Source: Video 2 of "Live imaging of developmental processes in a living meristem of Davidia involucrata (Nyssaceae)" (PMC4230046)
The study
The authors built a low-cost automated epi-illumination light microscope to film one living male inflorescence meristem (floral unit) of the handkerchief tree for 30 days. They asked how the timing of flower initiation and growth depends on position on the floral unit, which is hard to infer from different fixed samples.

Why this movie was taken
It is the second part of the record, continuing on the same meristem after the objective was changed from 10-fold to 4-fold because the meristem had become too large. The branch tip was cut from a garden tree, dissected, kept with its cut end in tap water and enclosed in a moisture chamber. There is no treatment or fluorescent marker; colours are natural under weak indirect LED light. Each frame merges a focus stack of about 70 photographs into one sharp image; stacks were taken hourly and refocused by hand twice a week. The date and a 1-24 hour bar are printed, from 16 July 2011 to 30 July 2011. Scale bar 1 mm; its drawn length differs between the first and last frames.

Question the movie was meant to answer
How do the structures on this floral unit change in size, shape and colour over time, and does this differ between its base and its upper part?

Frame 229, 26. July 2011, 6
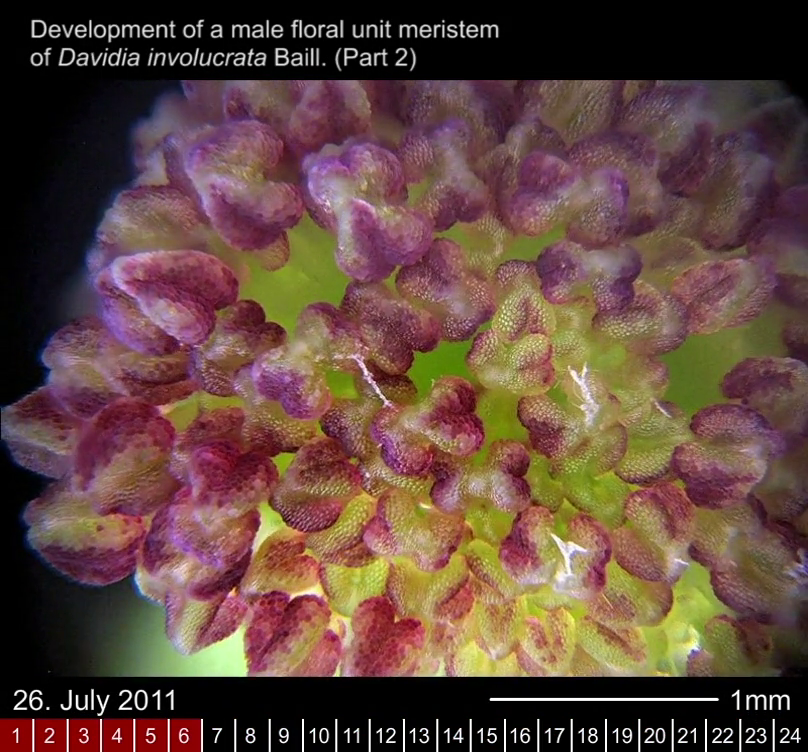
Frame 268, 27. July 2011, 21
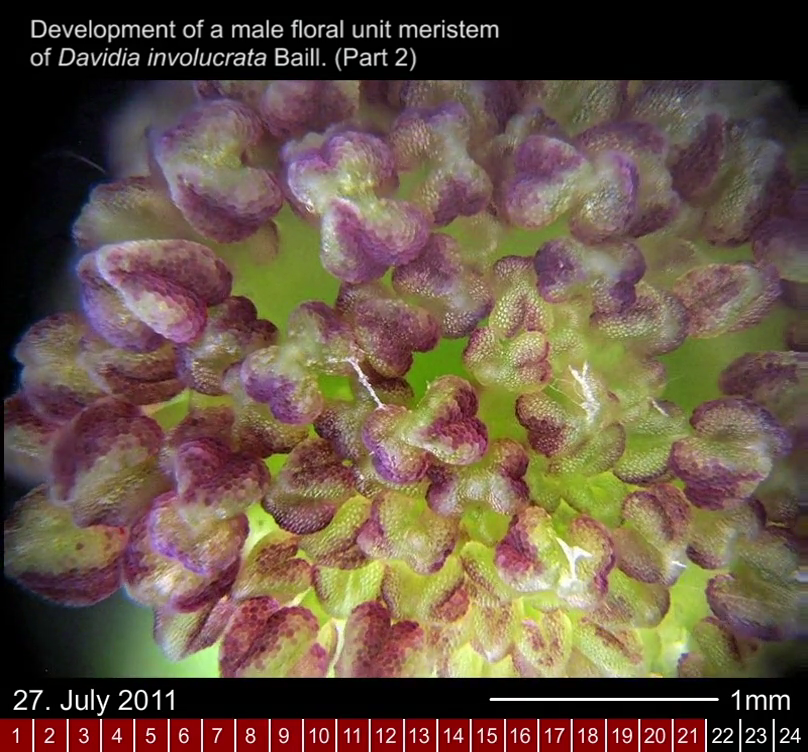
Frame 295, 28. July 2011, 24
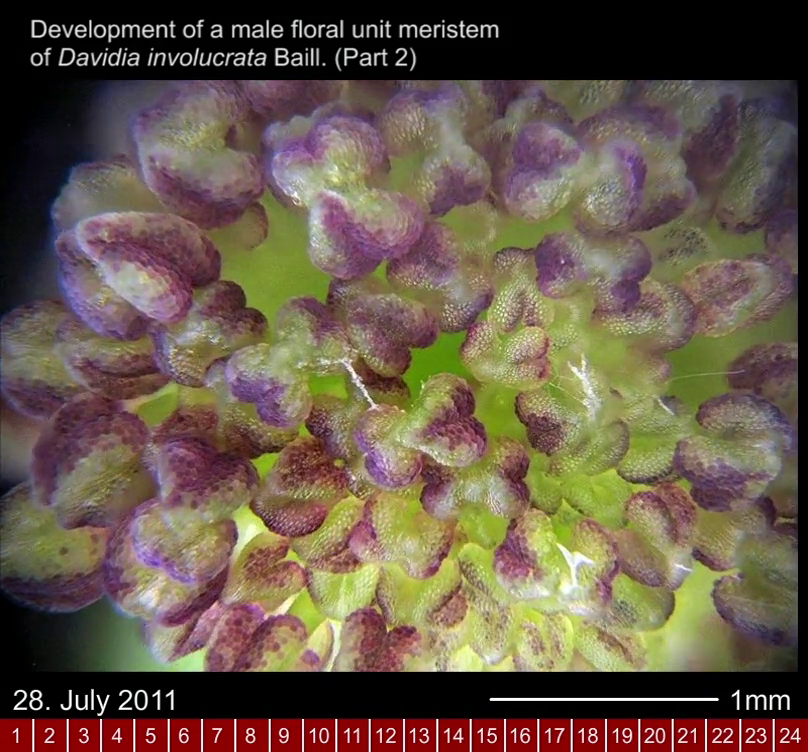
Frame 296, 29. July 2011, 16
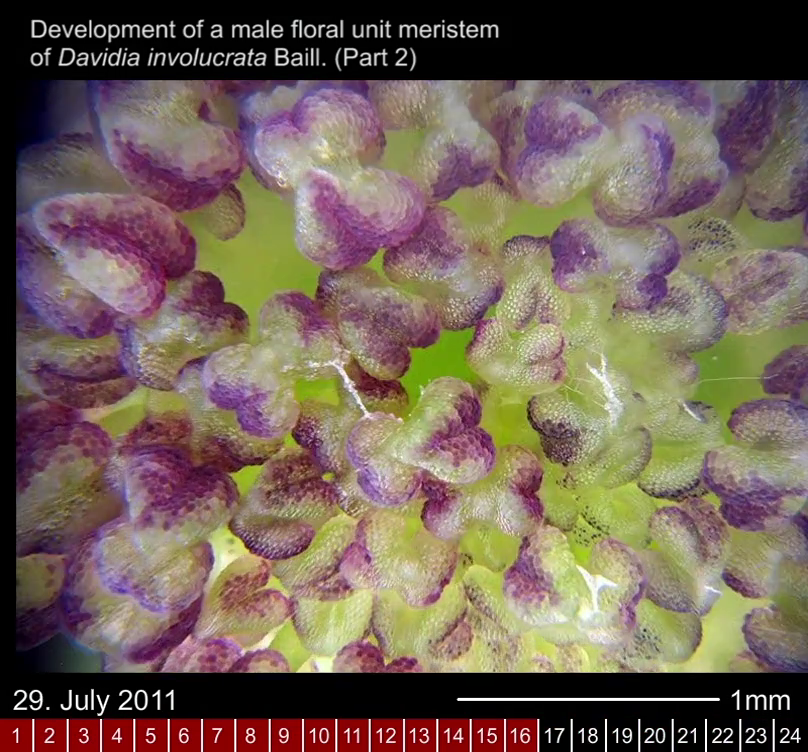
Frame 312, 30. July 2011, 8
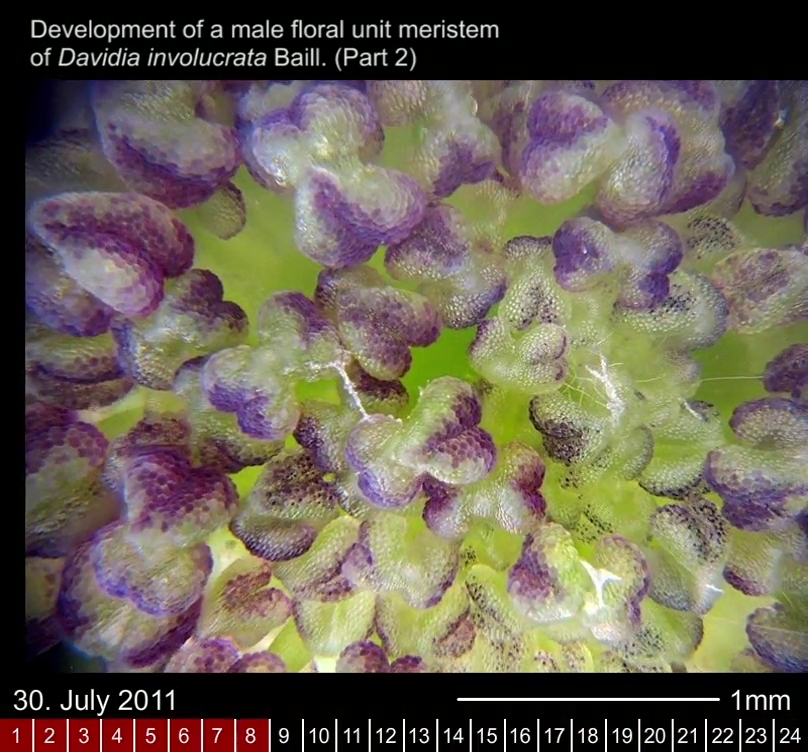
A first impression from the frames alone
Near-black single cells arise in both pigmented anther patches and tissue that never looked pink. Seen: by 29 July 16 h near-black, cell-sized dots stud the yellow-green tissue of the central pit, which showed no clear pink before, only faint specks late on 28 July. In the anther beside the white strand, an already purple patch turns black cell by cell. Another lower-right anther becomes sharply speckled between late evening and morning. Pale cells sit directly beside black ones and the organs stay plump. Inference: anthocyanin darkening alone cannot explain cells with no visible pink stage. Scattered phenolic- or tannin-storing cells that oxidise when they age or die could unite both routes. A normal late colour step is also possible.

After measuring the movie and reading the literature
Scattered cell-sized spots blacken within hours
On one cut handkerchief-tree flower head, 79 of 253 traced cell-sized spots turned nearly black one by one over the last 16 hours of filming, but the film does not show why, and mature flowers left on the tree also have nearly black anthers.

What could not be tested comes first. The film cannot show whether the blackening cells hold tannin or die, no attached head of the same age was filmed, and the start of the change in the central pit falls in a gap of about 16 hours that includes a zoom and refocus.

What is seen is solid but narrow. In the last 17 hourly frames, with constant magnification and whites, cell-sized near-black spots rise from 108 to 263. Of 253 spots traced back, 117 were already dark, 79 turned dark on film and 57 lay in between. The 79 darken at different times over about twelve hours, with a median rise of about five hours. Choosing spots at one time and judging them later still gives 53 of 220 newly dark and only one lost, although 8 of 100 chosen in the first frame fade, so the detector is imperfect.

The two routes in the first reader's claim do not stand equally. In one anther 15 of 15 spots were pink before and lose redness as they darken. Across the head 45 of 79 new spots were pink, but 40 of 79 matched nearby places were too, so pinkness hardly predicts which cell blackens. Only 7 of 79 were green. In the pit, 0 of 19 places showed pink in frame 295, yet faint specks appear from about 27 July, and up to 7 of 19 look reddish in poorer, earlier matches. "Never pink" is therefore supported only for the last evening.

Opening every source figure changed the reading. Figure 1F shows an attached flowering head with nearly black anthers. Ordinary late darkening, seen here spot by spot, is now the likeliest account. Oxidation of stored phenolics in an ageing cut shoot remains a close rival: Davidia leaves contain ellagitannins, and browning after loss of compartments is known. Nothing here measures it. Mould is less likely but open: the chamber is humid, threads lie nearby, and darkening comes slightly later farther from the white strand.

The paper describes red to purple anthers and pictures the specks in Figure 3L without comment. Only the hourly timing is new, on one head, with no fair control in the other movie. Comparing attached and cut heads of the same age, with sections and tannin and viability stains, would decide.

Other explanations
(a) Oxidation of stored phenolics in ageing or dying cells, about 35%. For: a detached head filmed for 30 days; blackening is spot by spot; Davidia leaves contain ellagitannins (PMC6155176); loss of compartments in senescence leads to browning (PMC5343912); 19 pit spots on green. Against: no measurement of tannin, death or enzyme; organs stay plump by eye; landmark distances still grew about 5% from frame 229 to 295, so tissue was not plainly dead; Fig. 1F shows dark anthers without long culture. It can overlap with ordinary maturation.
(b) Surface mould, spores or debris, about 15%. For: humid chamber; white strands and fine threads nearby; half-time rises weakly with distance from the strand (rho=0.25, p=0.025, n=79), the direction a spread would give; new spots are clustered. Against: 15 of 15 spots in one anther lie on previously pink places; several groups. Their fixed position is no evidence, because tracking followed the tissue.
(c) Focus, zoom or colour artefact, about 5% for the whole effect: constant bar and whites in 296-312 and the 308-picked control (53 of 220 new, 1 lost) speak against it, but it may exaggerate the 295 -> 296 step, which is the whole pit result.

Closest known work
Nearest: PMC4230046 (source, opened). Same specimen and endpoint (Fig. 3L), and dark mature anthers (Fig. 1F). Left as new: only the hourly timing of 79 traced spots and the scatter between them.
PMC5343912 (opened at selected passages): browning on loss of compartments in senescence; a general mechanism, no Davidia and no single-cell timing in the passages read.
PMC6155176 (opened): ellagitannins in Davidia leaves; no anthers.
PMC9002870 (opened at selected passages): phenolic idioblasts in legume anther tips; herbarium material, static.
PMC4294140 (opened at selected passages): polyphenol oxidase roles; background.
PMC1781452 and PMC10974171 (search abstracts only): anthocyanin inclusions in lisianthus petals; phenolic idioblasts in hops.
Ten searches of openly licensed papers found no description of cell-by-cell blackening in Davidia; older anatomy was not reachable.

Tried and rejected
Feature registration failed. The fixed luminance threshold was tripped by dark pink anthers. The first pit detector found 3 spots and was replaced. A check returned nothing and was rerun in two parts. The apparent slight shrink across the gap (template 1.10 against bar 1.147) was not used. Withdrawn from the first version: that most new spots come specially from pink cells, since nearby points were pink almost as often (40 against 45 of 79); that growth had nearly stopped; that spots staying put argues against mould; that at least six separate anthers repeat it; and "one in several cells", which was never counted.

